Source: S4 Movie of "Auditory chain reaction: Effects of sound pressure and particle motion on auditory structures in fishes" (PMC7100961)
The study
The authors place freshly euthanised fish of two species in a small water-filled tube tank with a shaker at each end, play a 200 Hz tone, and film the inside of the head by synchrotron X-ray phase-contrast radiography. Shakers driven in phase (0°) give maximum sound pressure at the tank centre; out of phase (180°) they give maximum particle motion.

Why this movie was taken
It shows a goldfish (Carassius auratus) in dorsal view, in the in-phase condition. Goldfish have Weberian ossicles, a chain of small bones linking the swim bladder to the inner ears. Single greyscale panel, no stain. Labels mark the swim bladder (anterior part, right), tripus, intercalarium, scaphium, lagenar and saccular otoliths (left) and pharyngeal teeth. Sound travels along the head-tail axis, horizontal here. The movies include short silent periods before and after the tone. Recorded at 198 frames per second, slightly mismatched to 200 Hz, so each tone cycle is sampled stroboscopically, not in real time. Original pixel size 3.67 µm; no scale bar or clock seen in the frames supplied.

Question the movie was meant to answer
Do the swim bladder wall and the Weberian ossicles move during the tone, and if so, which parts and in which directions?

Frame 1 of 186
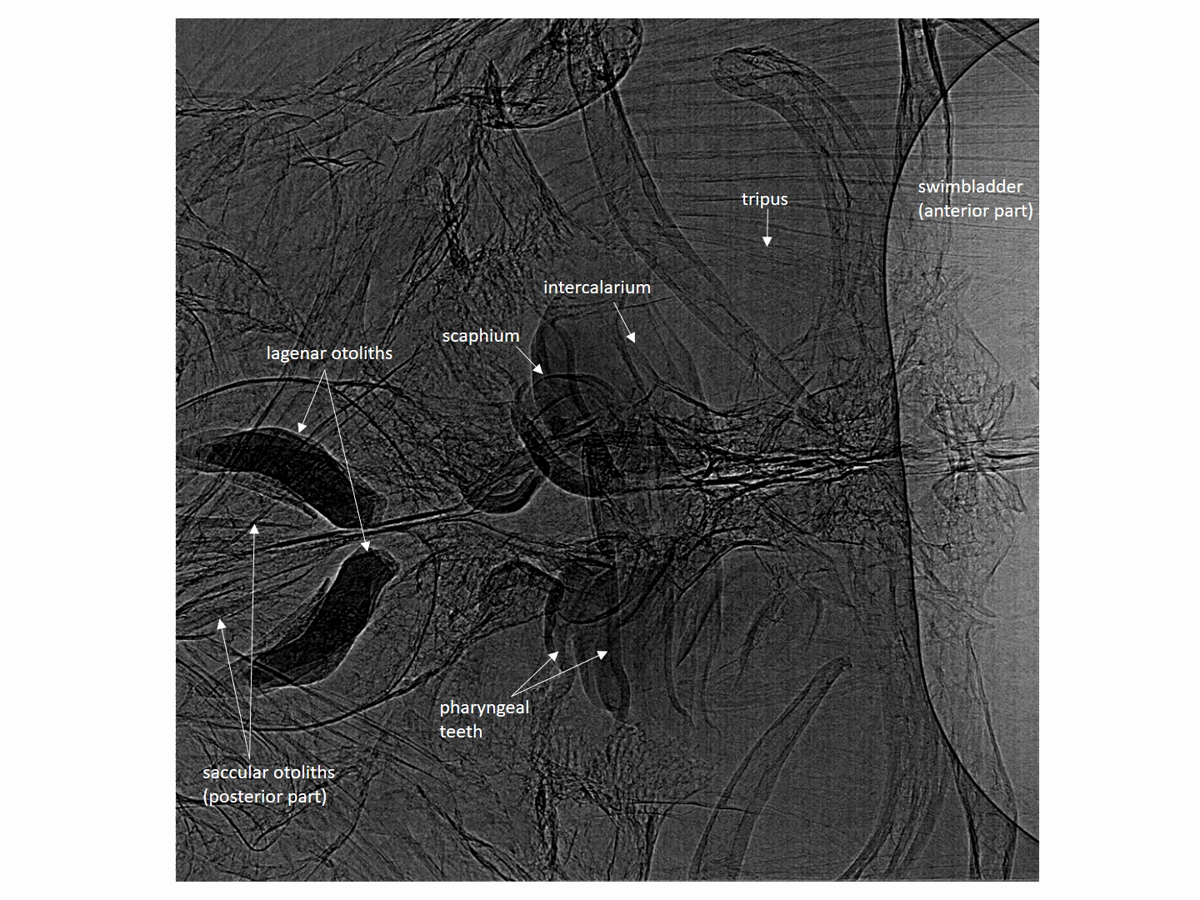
The goldfish's hearing chain runs from a gas-filled pressure sensor to the fluid-filled inner ears. Gas is far more compressible than tissue, so the anterior swim bladder should shrink and swell as sound pressure rises and falls. In otophysan fishes generally, each tripus, attached to the bladder wall, passes this motion through ligaments to the intercalarium and scaphium. The scaphium then displaces fluid that leads to the saccules, where otolith and hair-cell epithelium move relative to each other and the hair bundles bend.

Here the gas transmits X-rays well and the bladder's curved front wall stands out sharply behind the skull, while the mineralised lagenar otoliths absorb strongly. The thin ossicles are fainter and overlap other bones, including the pharyngeal teeth, which belong to the feeding apparatus.

In-phase shakers maximise pressure at the tank centre, testing whether bladder motion drives the ossicles and in which directions. The fish is dead, so any movement will be passive mechanics, with no muscle or nerve response, and slowed by stroboscopic sampling.

The system is probably at rest in the silent lead-in. The bladder wall is a single crisp contour and the otoliths are well defined, but one frame cannot prove stillness; it serves as the reference position.

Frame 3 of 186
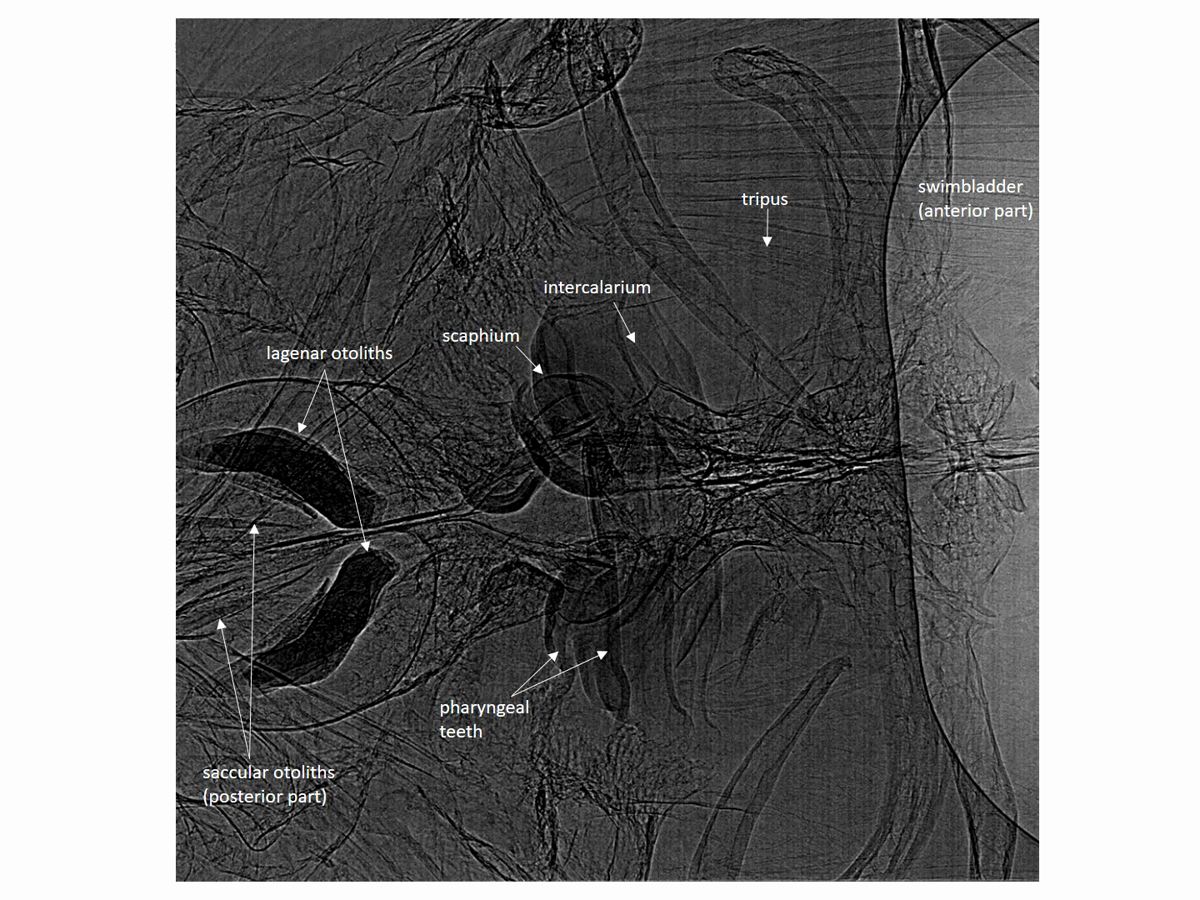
The hearing chain has not visibly moved. The anterior swim bladder's front wall keeps the same curve and position against the vertebral column, and the tripus, intercalarium and scaphium hold their places relative to it. The otoliths are also unchanged. The faint differences in the tissue texture in front of the bladder are no larger than image noise.

This fits a passive system in the silent lead-in, with no pressure swing to compress or expand the gas, but it does not prove silence. At 198 frames per second, a 200 Hz vibration advances by only about 4° of its cycle per recorded frame. If movie frames match recorded frames, these two views would catch the bladder at nearly the same phase even during the tone, and a full apparent cycle would take about 99 frames. Only a longer comparison can separate rest from slow apparent motion.

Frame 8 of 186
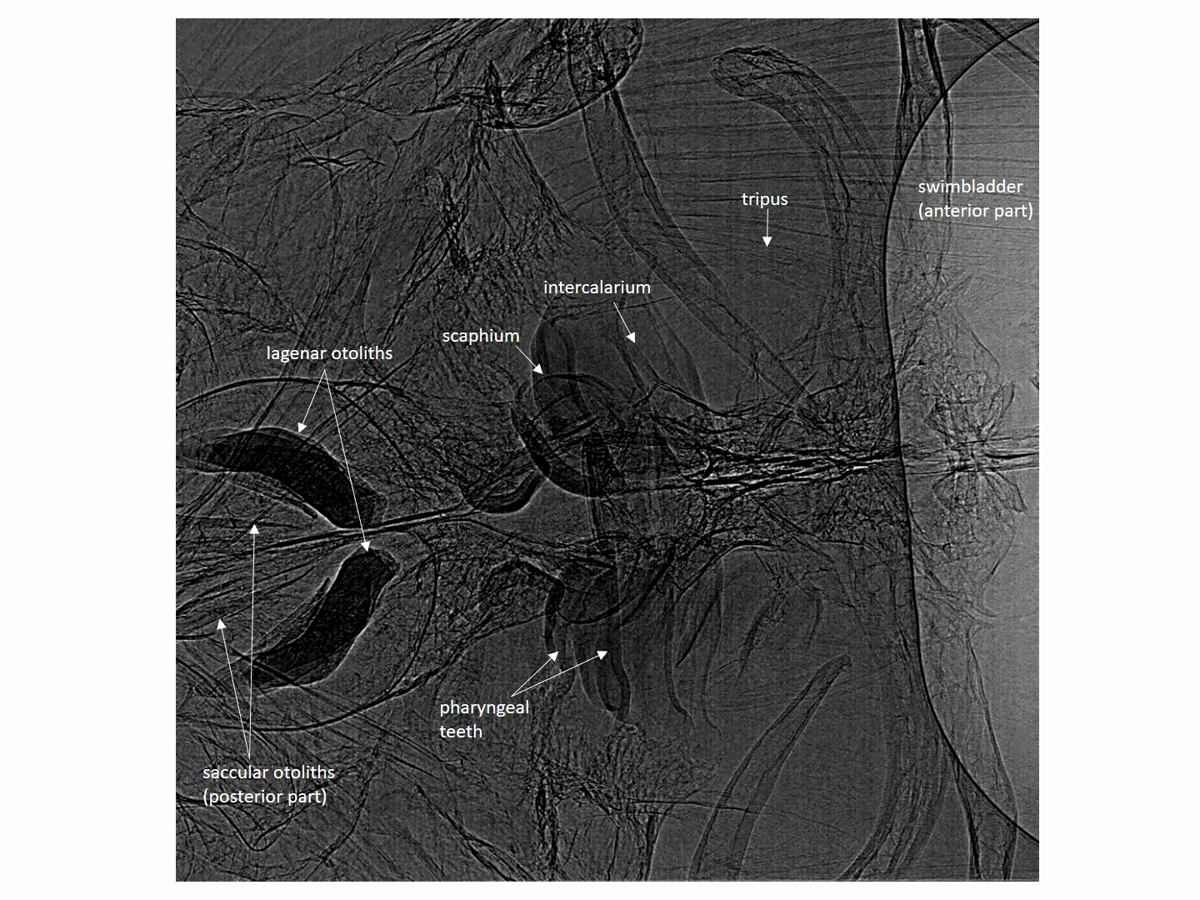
The hearing chain still shows no response. The anterior swim bladder keeps its front contour where it crosses the vertebral column and along both flanks, so the gas shows no detectable change in volume. The tripus, intercalarium and scaphium hold their places, as do the lagenar otoliths, and the remaining differences in texture are at the level of noise.

This makes the silent lead-in somewhat more likely. If movie frames match recorded frames, a steady tone would have advanced by about 25° of its cycle since the first frame. A large vibration caught in mid-swing should by now have shifted the bladder wall, although one caught near a turning point, or a very small one, could still look still. No structure jumps from one frame to the next either, as might be expected if a strong tone had begun to drive the wall at a phase away from its rest position.

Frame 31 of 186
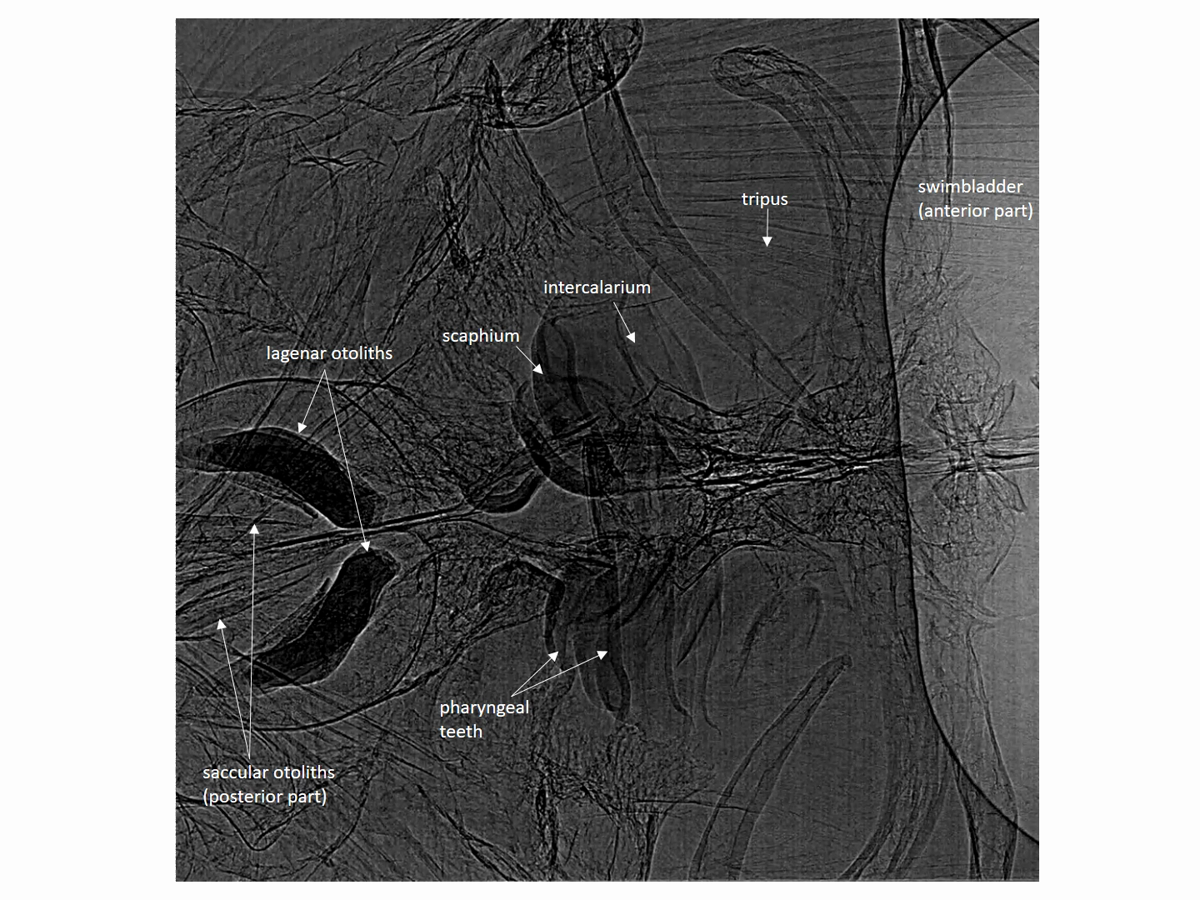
The tone starts to drive the hearing chain in this interval. The anterior swim bladder rests until frame 16, then is caught swollen in the very next frame; so abrupt a change suggests that many sound cycles pass between movie frames. Its front wall then moves smoothly tailward to about frame 25 and returns headward by 31, over roughly one wall thickness from end to end. Both flanks draw inward as they go tailward, while the midline crossing and lagenar otoliths barely shift, so the gas most likely shrinks and swells as pressure rises and falls.

The ossicles move with the bladder. The labelled scaphium and its counterpart on the other side swing toward the midline in the swollen state and away in the compressed one, by clearly more than the wall itself. The intercalarium and the hind part of the tripus also swing, the tripus drawing tailward and toward the midline on compression. The pharyngeal teeth do not join in.

Swollen at frame 17 and nearly so again at 31, the bladder shows an apparent cycle of about 15 frames, not 99, so the movie probably skips recorded frames. Sampling just below the tone frequency still keeps the order of phases.

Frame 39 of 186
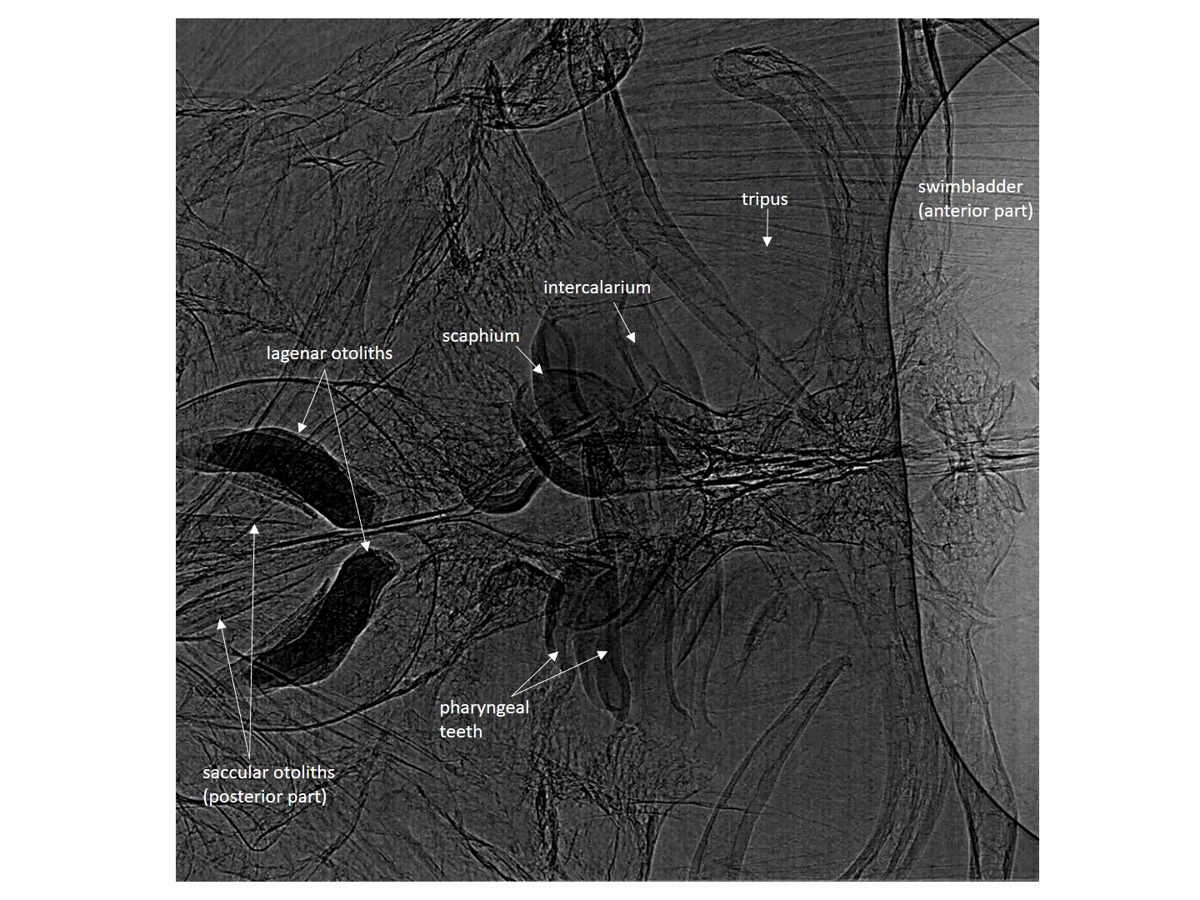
The anterior swim bladder is squeezed from its swollen to its compressed state, most likely as sound pressure rises. Its front wall lingers headward at about frames 32 to 35, then retreats smoothly tailward by roughly one wall thickness. The opposite flank draws in with it, while the wall crossing the vertebral column moves far less, probably because it is held there. Inward movement on both flanks, with the lagenar otoliths nearly still, fits a volume change rather than whole-body sliding.

This is about half of the roughly 15-frame cycle. Because sampling just below the tone frequency preserves the order of phases, it should be real compression, greatly slowed.

The tripus follows the wall, its hind part drawing tailward and toward the midline, as otophysan mechanics predict for a lever pulled by the bladder. The intercalarium shifts too, and the scaphium swings away from the midline by more than the wall moves. Its outline, smeared in mid-swing, sharpens as it reaches the outer turning point.

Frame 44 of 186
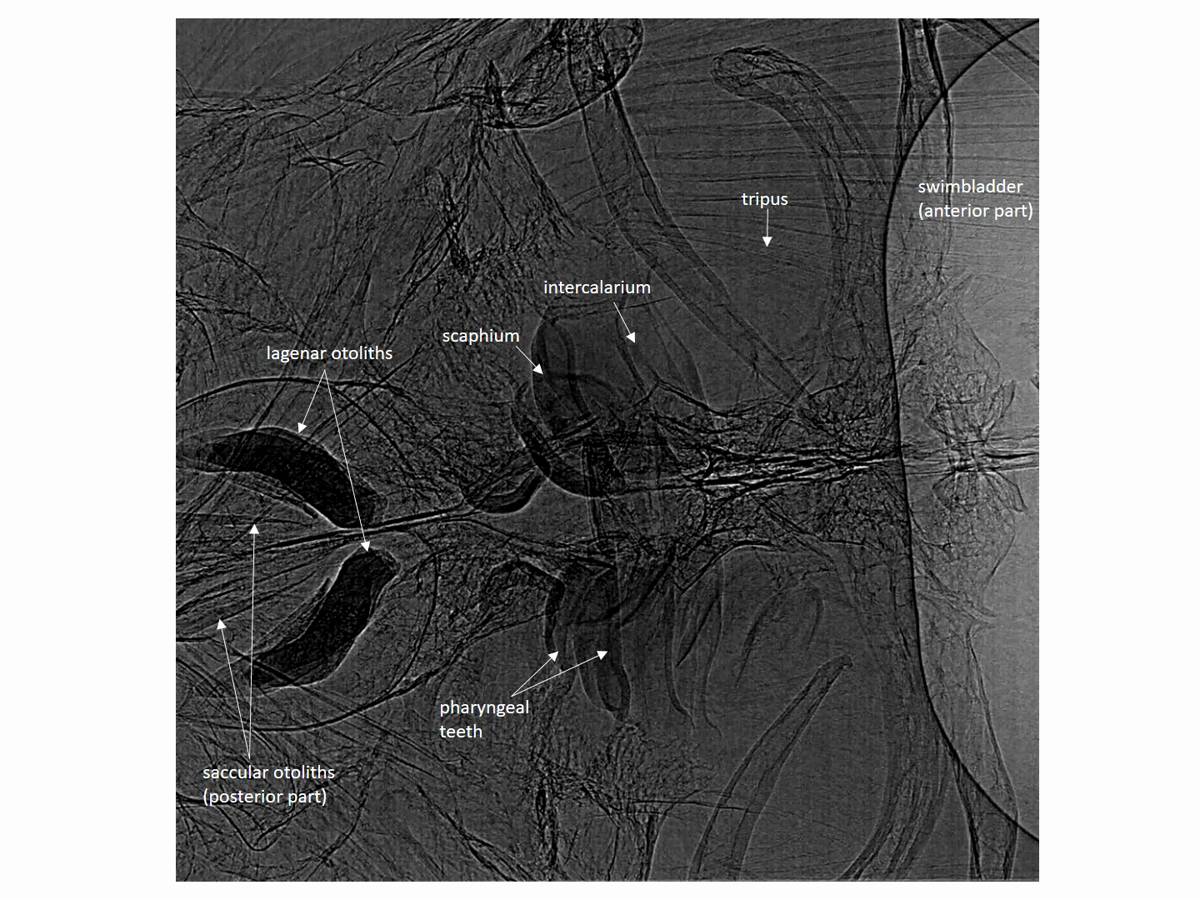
The anterior swim bladder has reversed and is expanding again, most likely because pressure has passed its peak and the compressed gas is swelling. Its front wall lingers near its drawn-in position until about frame 41, then moves headward through roughly half of its full swing. The opposite flank moves the same way, while the midline crossing moves less and the lagenar otoliths show no clear displacement of their own. This again suggests a volume change rather than sliding of the whole head.

Swollen near frame 32, compressed near 40 and half re-expanded by 44, the bladder is keeping to the cycle of about 15 frames.

The scaphium swings back toward the midline with the expansion, and the intercalarium and the hind part of the tripus return with it. The scaphial outline, sharp at the compressed turning point, fades as the bone passes mid-swing. It is probably smeared by its own speed, since the neighbouring teeth keep their edges.

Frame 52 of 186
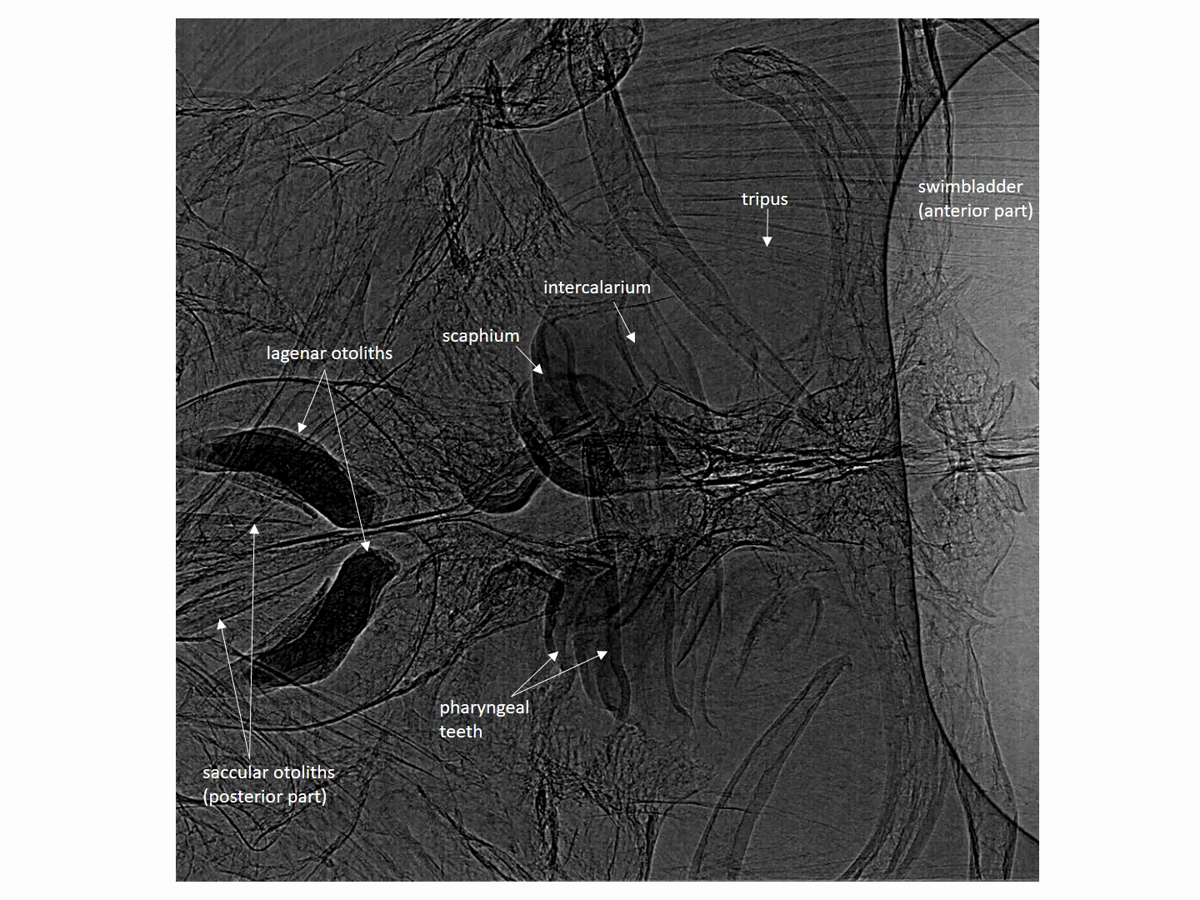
The anterior swim bladder passes through its fully swollen state and is already being squeezed again, as expected when pressure falls to its lowest and then rises. Its front wall beside the tripus reaches its headward limit near frames 47 to 48, pauses, and then draws tailward, ending just beyond the middle of its swing. The opposite flank does the same, while the midline crossing and the lagenar otoliths scarcely move.

The wall was moving headward through mid-swing at the start and is moving tailward through it at the end, so it is near the same place but in the opposite phase. That is what eight frames, about half of a 15-frame cycle, should give.

The ossicles turn with the bladder. The scaphium swings to its innermost position near the midline by about frame 48, where its outline is distinct, then moves outward and blurs again at 52. The hind part of the tripus reverses too, from headward to tailward, and the intercalarium swings with the pair.

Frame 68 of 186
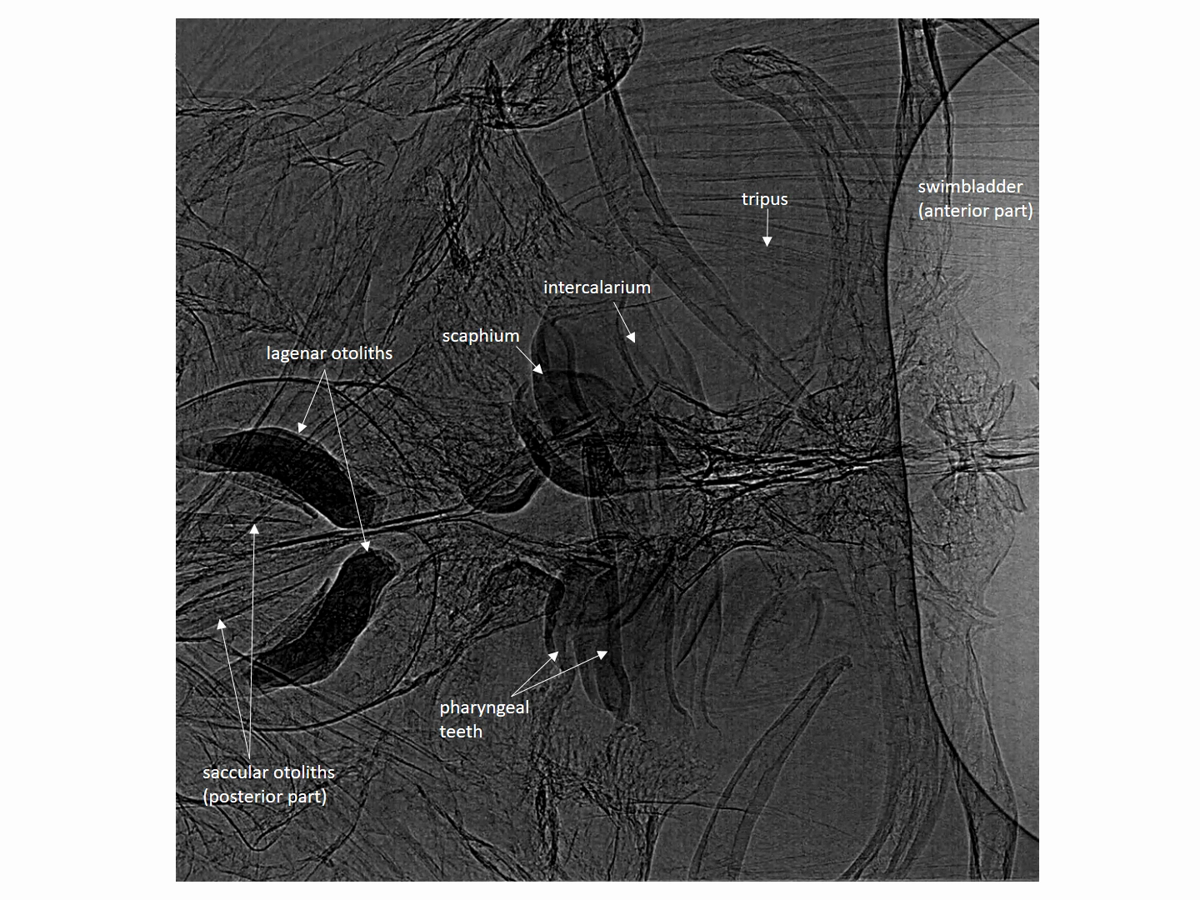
The anterior swim bladder completes a full squeeze and swell, most likely one apparent cycle of rising and falling pressure. Its front wall beside the tripus reaches its tailward limit near frame 56, its headward limit near 62 to 64, and is most of the way tailward again at 68. The swing spans about one wall thickness, and the opposite flank follows it, while the midline crossing moves far less and the lagenar otoliths keep their place in the head.

The end state differs little from the start only because sixteen frames are almost exactly one cycle. The swollen state near frame 63 falls about 15 frames after the one near 48, which supports that period.

The whole chain goes round with the bladder. The scaphium moves outward to frame 56, inward toward the midline to about 63, and outward again, always farther than the wall. The hind part of the tripus and the intercalarium swing in step, so the wall's motion is being passed along the chain.

